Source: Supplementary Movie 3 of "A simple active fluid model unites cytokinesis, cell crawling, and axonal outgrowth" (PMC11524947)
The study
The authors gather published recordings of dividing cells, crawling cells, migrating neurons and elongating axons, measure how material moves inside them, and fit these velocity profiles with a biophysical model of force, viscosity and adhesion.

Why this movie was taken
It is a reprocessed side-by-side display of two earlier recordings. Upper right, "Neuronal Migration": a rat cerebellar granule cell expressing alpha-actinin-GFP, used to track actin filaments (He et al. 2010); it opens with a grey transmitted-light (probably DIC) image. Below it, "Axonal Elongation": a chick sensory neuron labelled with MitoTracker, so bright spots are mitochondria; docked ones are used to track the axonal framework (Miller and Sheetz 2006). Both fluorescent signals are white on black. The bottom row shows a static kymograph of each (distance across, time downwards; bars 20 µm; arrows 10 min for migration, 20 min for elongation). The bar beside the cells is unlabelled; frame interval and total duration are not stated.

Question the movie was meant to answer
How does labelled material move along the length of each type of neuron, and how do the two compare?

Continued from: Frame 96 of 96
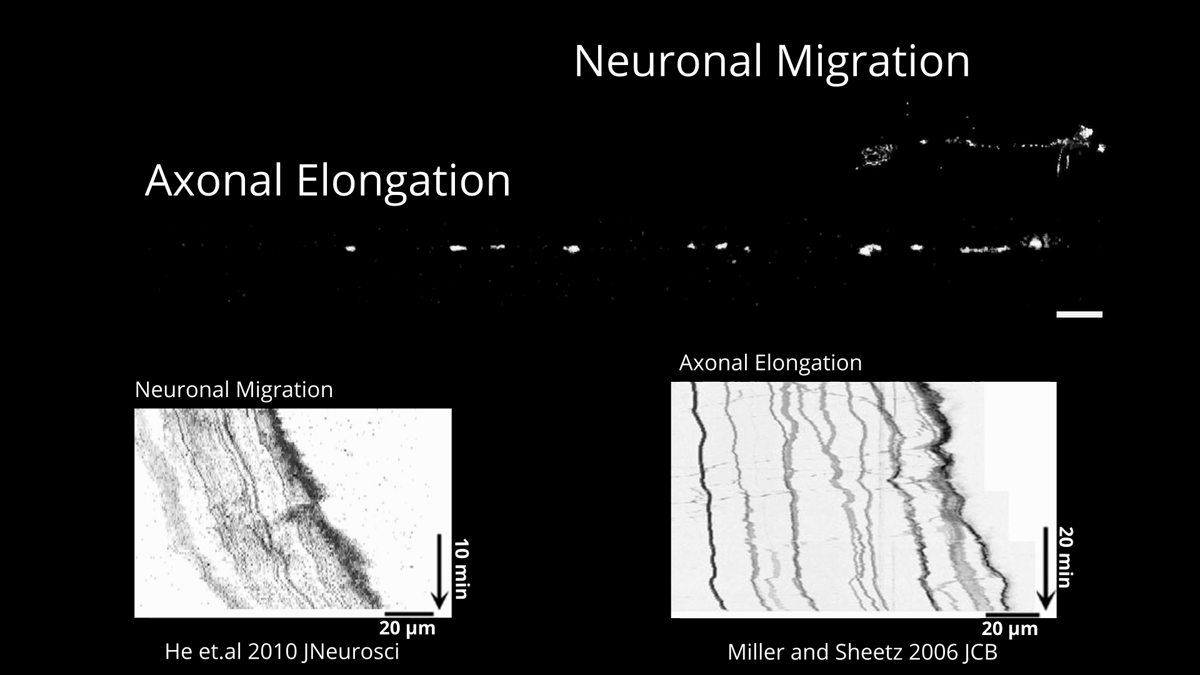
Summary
Both neurons couple a growth cone to the material behind it, so cone traction, framework stiffness and adhesion together probably set how far movement spreads. The frames carry no clock. Matching the axon frames to their kymograph suggests about half a minute per frame, or roughly 50 min; the granule cell frames do not match theirs well enough, so events are given by frame number.

The granule cell stays a transmitted-light still until alpha-actinin-GFP appears at frame 11. Its front leads around 17, 29, 44 and 86; its soma catches up around 21, 57, 66–75 and 96, and the two travel nearly together around 23–27. The cone spreads and shrinks repeatedly, yet from frame 23 to 96 soma and cone front advance by similar amounts, the soma slightly more.

The sensory axon first advances almost as a unit (1–10), then recoils (17–21), resumes abruptly at 23, recoils again near 34, and stretches in mid-shaft (39) and distally (61–86). From 86 to 96 the shaft moves forward while the terminal mass stalls. Small mitochondria meanwhile run past docked ones, probably on microtubule motors.

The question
The movie answers this partly. In the granule cell, alpha-actinin along process, soma and cone moves forward together over the whole recording, through alternating front-led and soma-led phases: bulk translocation in steps. In the axon, docked mitochondria also move forward, but displacement rises, unevenly, toward the tip. Between frames 1 and 96 the most proximal gains a little under half as much as the terminal mass, so translocation is combined with stretching. A speck beside the axon ends within a few percent of the tip's displacement from where it began, so reframing does not create this gradient. Both kymographs agree; by their scales the granule cell's front moves about 100 µm/h and the axon's tip about 33 µm/h. The second lies near the mean for elongating chick sensory neurites elsewhere, 24 µm/h (PMC5544698). Brief reframing, mobile or redistributing mitochondria and changing alpha-actinin limit precision. Markers differ, each type has one cell, and force and adhesion are not measured.

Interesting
First, the granule cell's soma and process gain about twice as much ground as the front while the cone shrinks from a fan to a wedge (66–75). Few contacts, stored tension or rear contraction could suffice. In glia-guided granule cells, adhesions in the leading process seem to matter more for soma movement than rear release (PMC4289176). The observation is fairly certain, the mechanism is not. Combine traction force microscopy with an adhesion marker, then sever the process or inhibit myosin II locally at the rear.

Second, the axon recoils repeatedly, most near its tip (17–21, 34), and later its shaft closes on a stalled tip (86–96). The framework may store elastic tension that adhesion damps proximally, and may also contract distally. I am moderately sure, since specks beside the axon argue against drift but mitochondrial redistribution contributes. Detach the cone while tracking photobleached microtubule marks, on substrates of differing adhesiveness.

Third, small mitochondria leave or pass docked ones toward the soma (39–44, 53–57), and one apparently pauses and reverses (75–86). Docking may be reversible, with dynein returning organelles from the distal shaft. Retrograde movement is likely; identities and splitting are less certain. Photoconvert single mitochondria and inhibit dynein, and perturb the docking protein syntaphilin separately.

